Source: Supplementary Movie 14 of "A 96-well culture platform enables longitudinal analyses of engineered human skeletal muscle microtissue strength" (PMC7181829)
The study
The authors grow 3D human skeletal muscle microtissues (hMMTs) from primary human myogenic progenitors in a silicone (PDMS) 96-well plate. Each tissue is anchored around two flexible vertical micro-posts, and contractile force is calculated from how far a post bends.

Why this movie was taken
It is part of a test of chemotherapy drugs on already formed, post-mitotic myotubes. hMMTs received one dose of Irinotecan (16 or 72 µM in the study; which dose is filmed is not certain) or DMSO vehicle on Day 7 of differentiation and were tested on Day 14. A title card names Irinotecan and tetanus (20 Hz) stimulation. Companion movies show a control clip and a treated clip in turn; this layout is likely here but not confirmed. The view is bright-field, filmed by a smartphone through a microscope (4X or 10X), of a micro-post and the tissue on it; there is no fluorescent marker. Electrical pulses are at 20 Hz. Playback speed, clock and scale are not known.

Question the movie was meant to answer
How does the micro-post move during electrical stimulation, and does this differ between vehicle-treated and Irinotecan-treated tissues?

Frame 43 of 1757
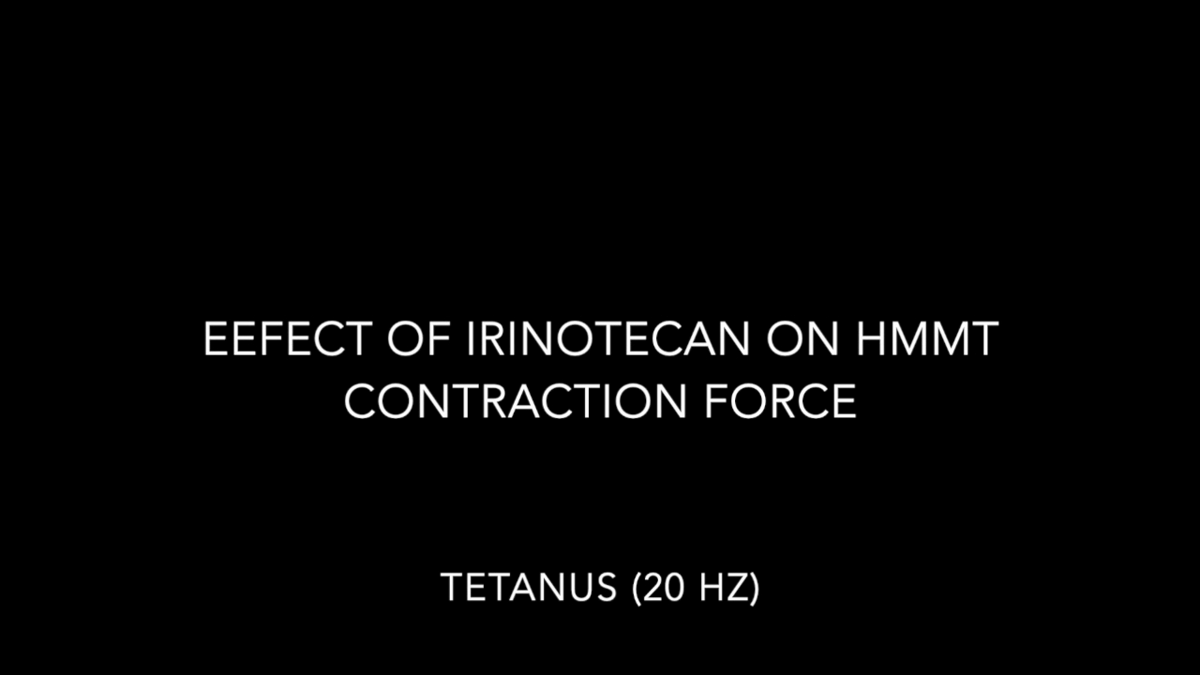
The system is a strip of engineered human skeletal muscle: multinucleated myotubes, fused from primary myogenic progenitors, aligned between two flexible silicone posts that act as artificial tendons. In such myotubes, an electrical pulse depolarises the membrane, the voltage sensor (the dihydropyridine receptor) opens ryanodine receptors, and calcium leaves the sarcoplasmic reticulum to bind troponin, letting myosin pull on actin. The shortening tissue bends its posts inward, so post displacement reports force. At 20 Hz, pulses come every 50 ms, usually faster than immature human myotubes can clear calcium and relax, so twitches should fuse into a sustained tetanic pull, held until stimulation stops.

The experiment asks whether Irinotecan, given once at Day 7, weakens that pull by Day 14. Its active metabolite, SN-38, traps topoisomerase I on DNA, which is most lethal in replicating cells. Post-mitotic myotubes avoid replication damage, but trapped complexes can also block transcription, and mitochondrial or oxidative injury is possible. Any force loss could therefore reflect myotube loss, thinning, or poorer calcium handling and sarcomere function; post motion alone cannot separate these.

No tissue is visible yet: the title card names only the drug and the 20 Hz tetanus, so resting tension and contraction remain unknown.

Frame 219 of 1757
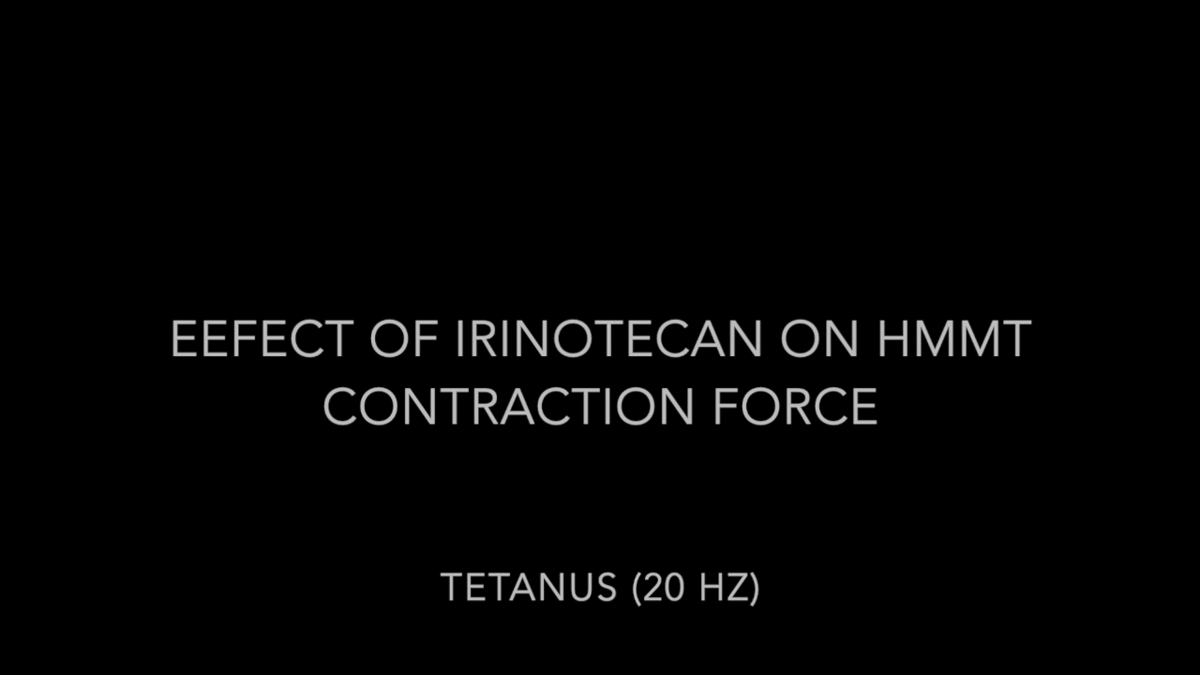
The muscle tissue has still not appeared: only the title card runs through this interval and begins to fade, so nothing can yet be said about the myotubes' resting tension, their response to 20 Hz pulses, or any effect of Irinotecan.

When the tissue comes into view, its state before stimulation will matter. Myotubes and the matrix around them normally hold passive tension, so a post may already lean inward at rest, and only the extra bend once pulses begin reports active, calcium-driven force. A drug that thinned the myotubes or impaired their sarcomeres would probably reduce that extra bend, whereas a drug that slowed calcium reuptake could leave the peak largely intact and delay the post's return. The size of the pull and the speed of relaxation are therefore separate clues, although an unknown playback speed would limit any reading of absolute rates.

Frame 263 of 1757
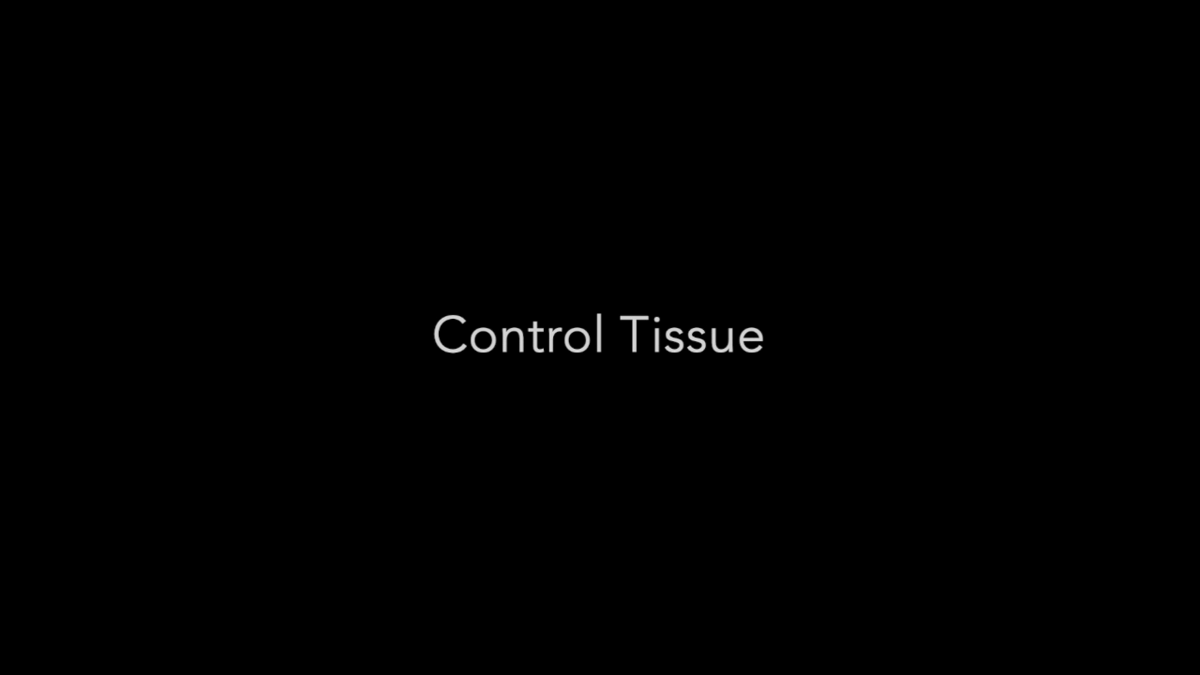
The muscle is still out of view, but the next tissue is now identified: a new card names it "Control Tissue", which confirms that an untreated reference comes first. By the study design this is presumably a microtissue given DMSO vehicle on Day 7 and stimulated on Day 14, although the card does not say so.

This tissue matters because its myotubes should have kept normal transcription through the second week of differentiation, when, in cultured human muscle, fibres generally go on adding sarcomeres and maturing their calcium-release machinery. Its post deflection will therefore set how much tetanic force these cells can make without drug. Vehicle also controls for any effect of the solvent itself on membranes or contraction. One tissue cannot show the normal spread between microtissues, so a later difference from the treated one would illustrate a drug effect rather than prove it.

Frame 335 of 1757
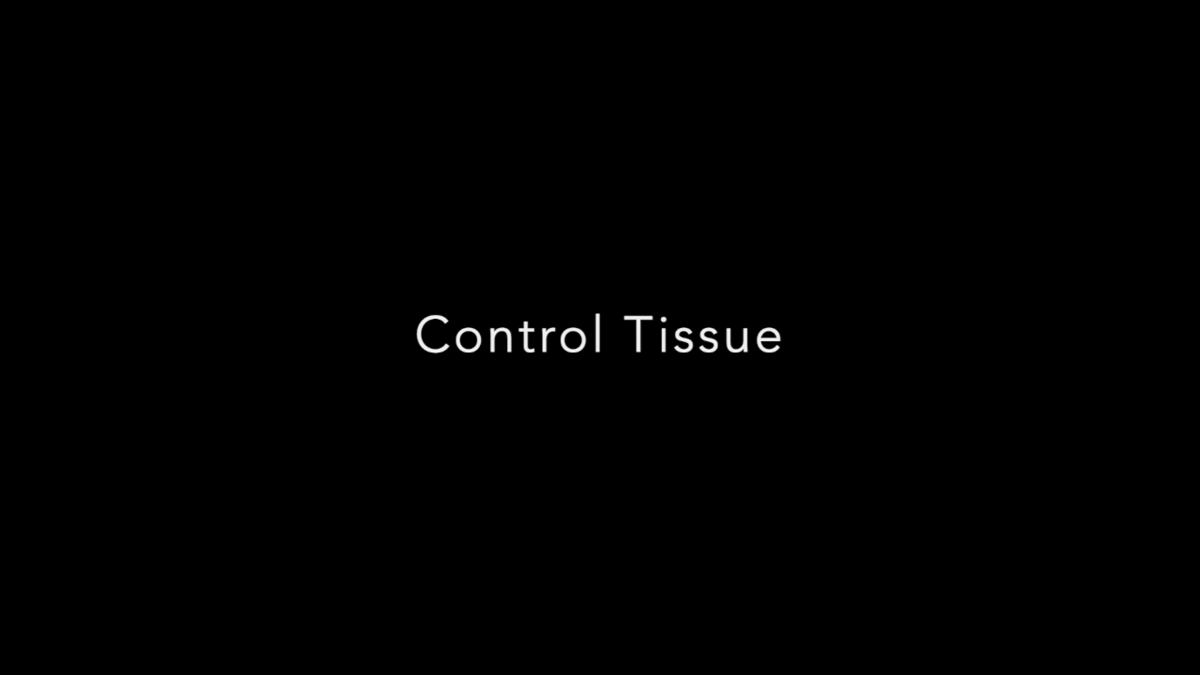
The control muscle is still hidden behind its label throughout this interval, so its myotubes' resting tension and their answer to 20 Hz pulses remain unobserved, and no earlier reading is strengthened or weakened.

One point will help once the tissue appears. A post bends only as far as force can pass from the sarcomeres through the myotube membrane and surrounding matrix to the tissue wrapped around the silicone. A healthy control should therefore move post and tissue together; if the tissue slid along or strained around a still post, the fault would probably lie in anchorage rather than in calcium release or myosin. In other skeletal muscle, a fused tetanus rises to a plateau as calcium keeps troponin occupied, while incomplete fusion leaves a ripple at the pulse rate. Whether this control does either is not yet known.

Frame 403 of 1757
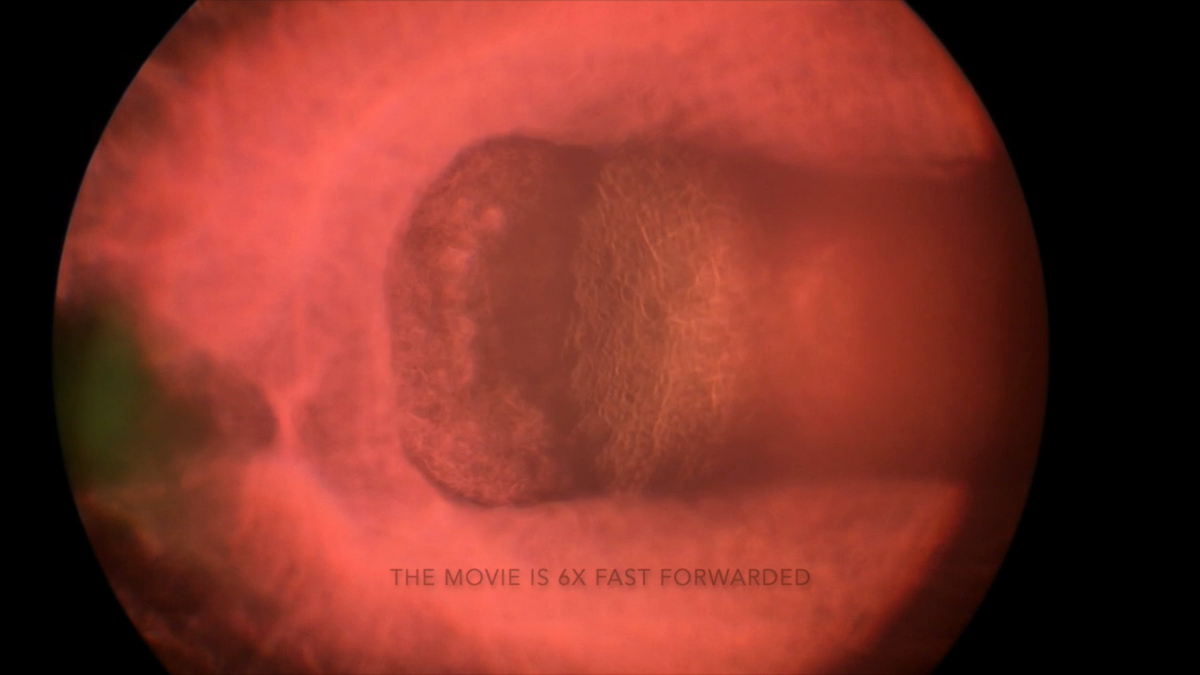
The control muscle is now in view and makes its first clear pull: the post holds still for about 39 frames, then shifts inward along the tissue within the last three, already covering about a fifteenth of the post's own width. The shift fits myotubes entering a tetanus, with calcium letting myosin shorten the sarcomeres, although nothing in view marks when pulses begin, so a spontaneous contraction cannot be strictly excluded. The surrounding well stays in place, which argues against a stage or camera movement.

The fibrous-looking patch just inside this end moves with the outer margin by nearly the same amount. The end therefore travels as one piece, as expected if the muscle's force is bending the post, rather than squeezing the tissue locally between margin and patch; bright-field cannot resolve sarcomeres.

A caption now gives 6x playback. At ordinary frame rates, several 50 ms pulse intervals would fall between displayed frames, so the pulse-rate ripple I proposed looking for probably cannot be judged here.

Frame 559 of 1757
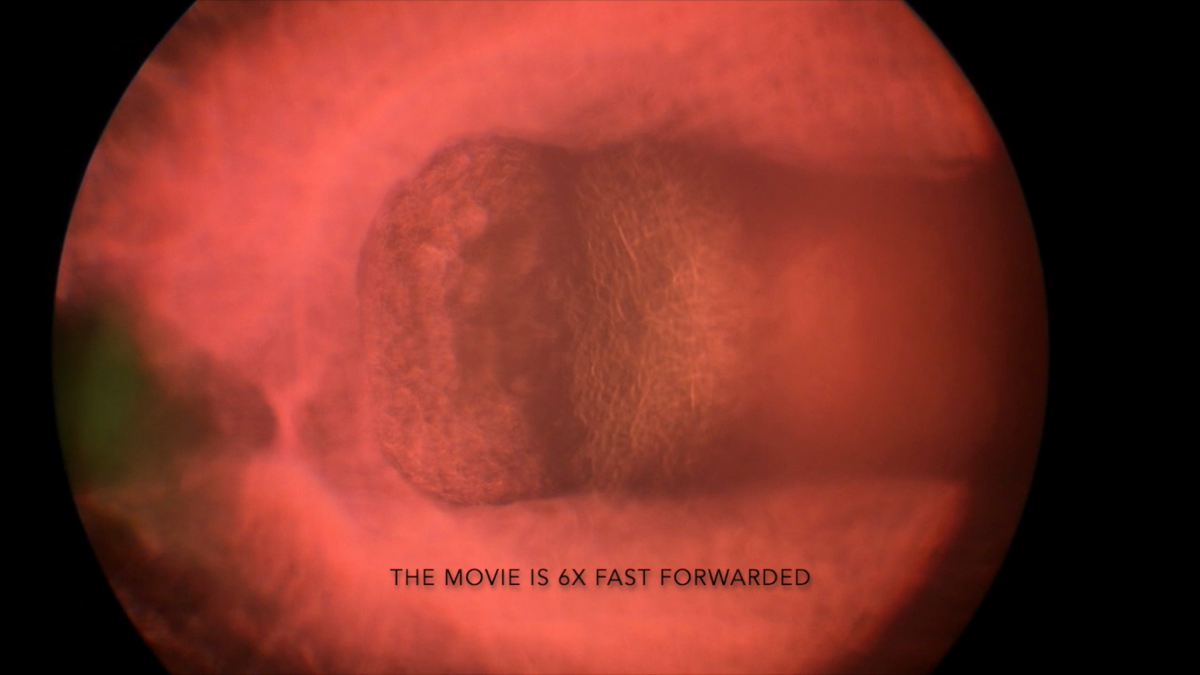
The control muscle contracts and relaxes repeatedly. It completes the pull already under way, releases, pulls in again and is back outward by the end, where the next pull is just beginning. Each pull is probably a separate 20 Hz train, though pulse timing is not shown. During release, the sarcoplasmic reticulum calcium pump (SERCA) presumably clears calcium from the myotubes, cross-bridges detach, and the bent silicone post, with the stretched matrix, pulls the tissue end outward again.

Each pull bends the post by about a sixth of its width. The rise is steep at first and then creeps upward for some 20 frames until release, so force is still growing slowly late in the train. The two peaks differ by only about 2% and the outward positions nearly coincide, so this control shows little fatigue, slippage or lasting shortening over these cycles.

The fibrous patch travels almost as far as the outer margin while surface detail shifts in focus, which favours a post tilting as one piece over local compression. Release reaches halfway roughly 9 to 11 frames after the hold ends, about 2 s of real time if playback is 30 frames per second.

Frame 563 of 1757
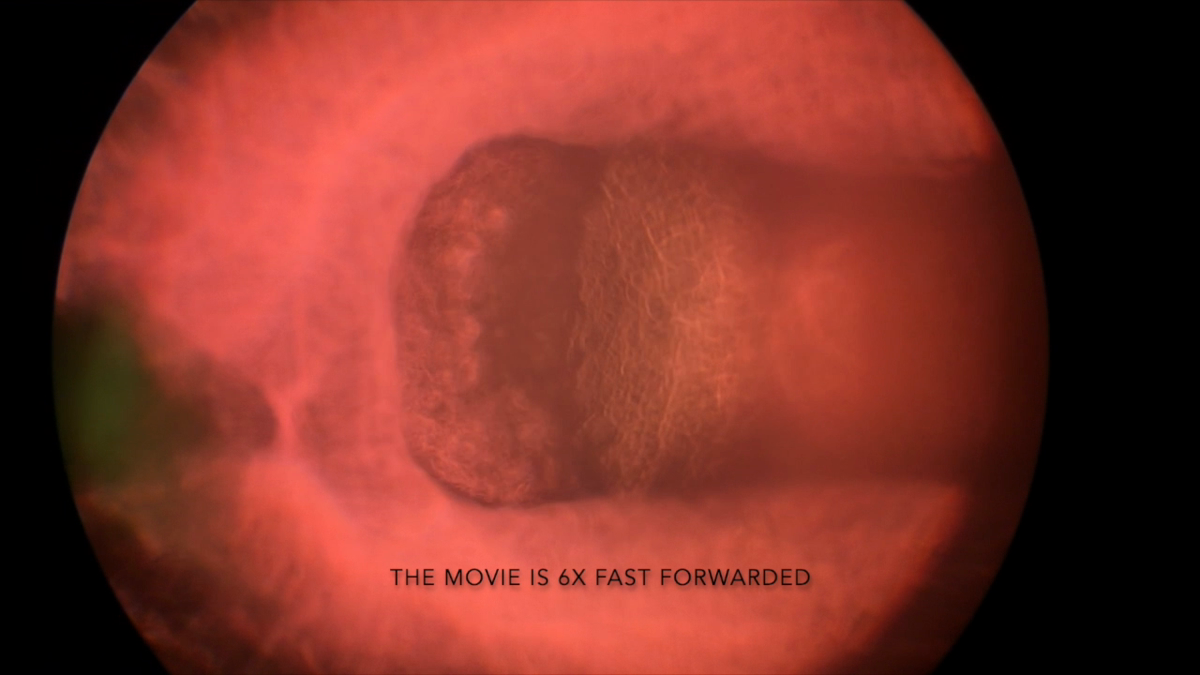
The control muscle pulls again from its relaxed position and, within these four frames, carries the post through a little over half of the inward travel its earlier pulls reached. That steep start fits a 20 Hz tetanus: in skeletal muscle generally, the first few pulses load enough calcium onto troponin to recruit cross-bridges, and later pulses keep it there while myotube force builds toward balance with the bent post. If playback is about 30 frames per second, 6x speed puts this half-rise within roughly 0.8 s. The interval is too brief to show whether force will plateau.

The fibrous patch follows by nearly as much as the margin. The tissue end does not visibly widen sideways as it shortens, which also favours post tilt over local compression, since squeezed tissue should bulge, although bulging in depth would be missed.

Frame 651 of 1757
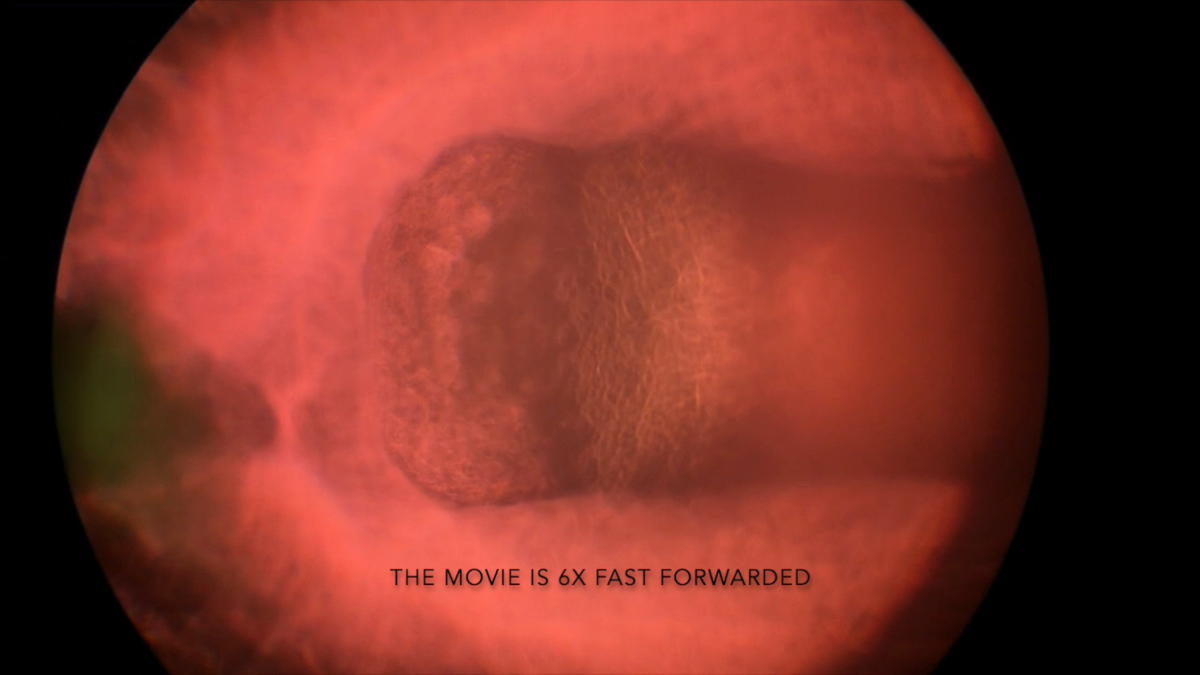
The control muscle completes its pull, holds it for a time and then relaxes fully. From the early step, the post moves almost as far inward again before reaching its peak, so force keeps building, ever more slowly, until the train presumably ends. There is no clear sag while the pull is held: the outward movement, once it starts, runs straight into relaxation, which argues against early failure of membrane excitation or calcium release within the train.

The return is half complete about seven to ten frames after the peak is lost and about nine-tenths complete after some 18 frames, roughly 3.6 s of real time if playback is 30 frames per second. The tissue then rests near its earlier outward position, probably as SERCA lowers calcium, cross-bridges detach and the elastic post recoils. There is little sign of residual contracture. The fibrous patch moves almost as far as the margin, consistent with post tilt.

This peak is about 6% lower than the first, a hint of fatigue. At the end the margin begins to edge inward again, probably the start of the next pull.

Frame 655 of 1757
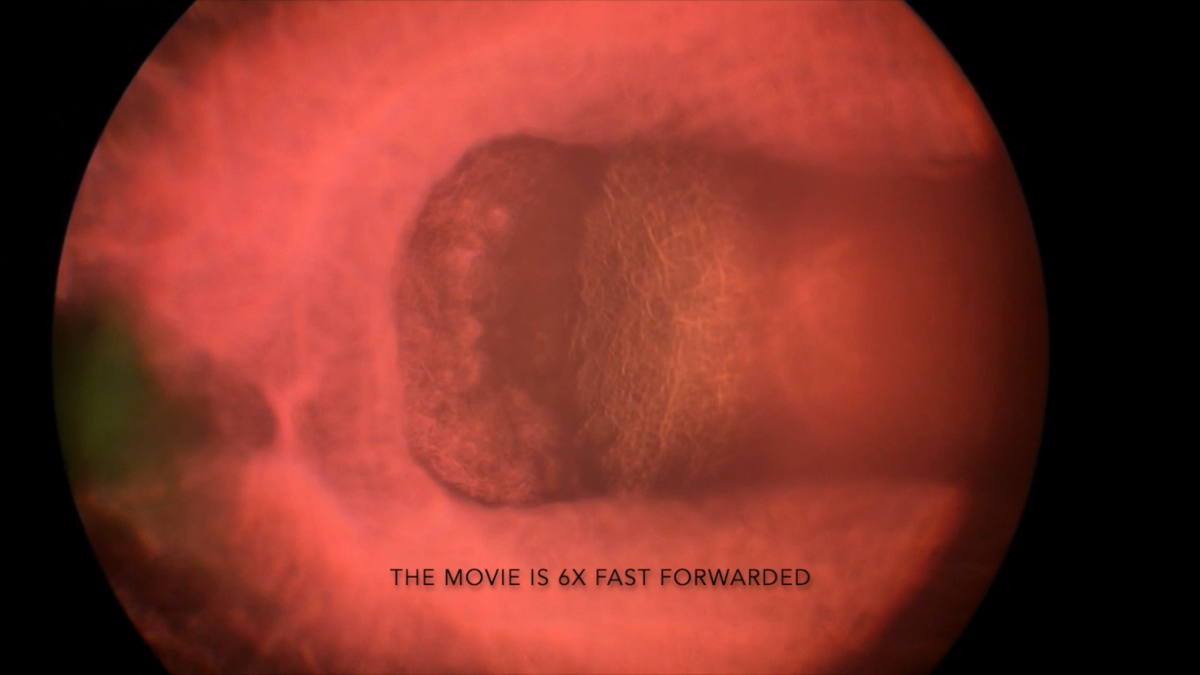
The control muscle starts another contraction from its relaxed position. The outer margin moves inward along the tissue within four frames, about 0.8 s of real time if playback is 30 frames per second, and is still inward at the end. This fits the start of another 20 Hz train, with calcium release again outpacing SERCA uptake so that more cross-bridges pull on the post.

The myotubes can evidently be recruited again soon after relaxing, so the previous long pull caused no lasting loss of excitability. Whether they still make full force is open, since the previous pull kept deepening after a similar early step.

The fibrous patch shifts the same way by nearly the same amount, and the end does not visibly widen. Post tilt remains the simpler reading, although slight compression along the tissue is possible.

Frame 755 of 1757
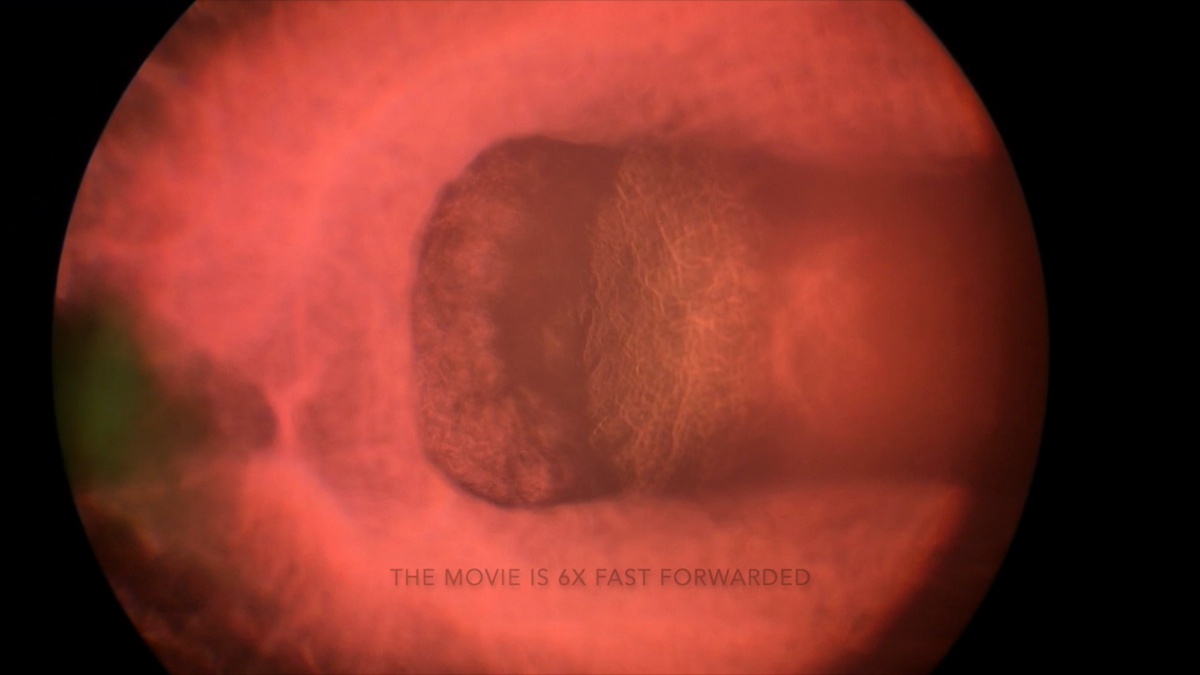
The control muscle finishes its pull, relaxes to rest and then contracts again, so its myotubes can still make most of their force. The early step was a little under three-fifths of the total inward travel. The post then moved on to a peak, released, and settled outward for a few seconds of real time if playback is 30 frames per second before the next pull.

Each peak is slightly lower than the one before: this interval's two are about 10% and 14% below the first of the sequence, with the rest position almost unchanged. That steady decline suggests mild cumulative fatigue, for example a little less calcium released per train or fewer cross-bridges formed; tissue slipping on the post is less likely, because the rest position holds.

Underneath, SERCA probably lowers cytosolic calcium between trains, letting cross-bridges detach and the post recoil. Within each pull the bend keeps creeping inward until release. The small outward shift at the very end, after about 25 frames of pulling as before, is probably release beginning.

The fibrous patch moves almost as far as the margin, and surface focus changes reversibly with each pull, still favouring post tilt.

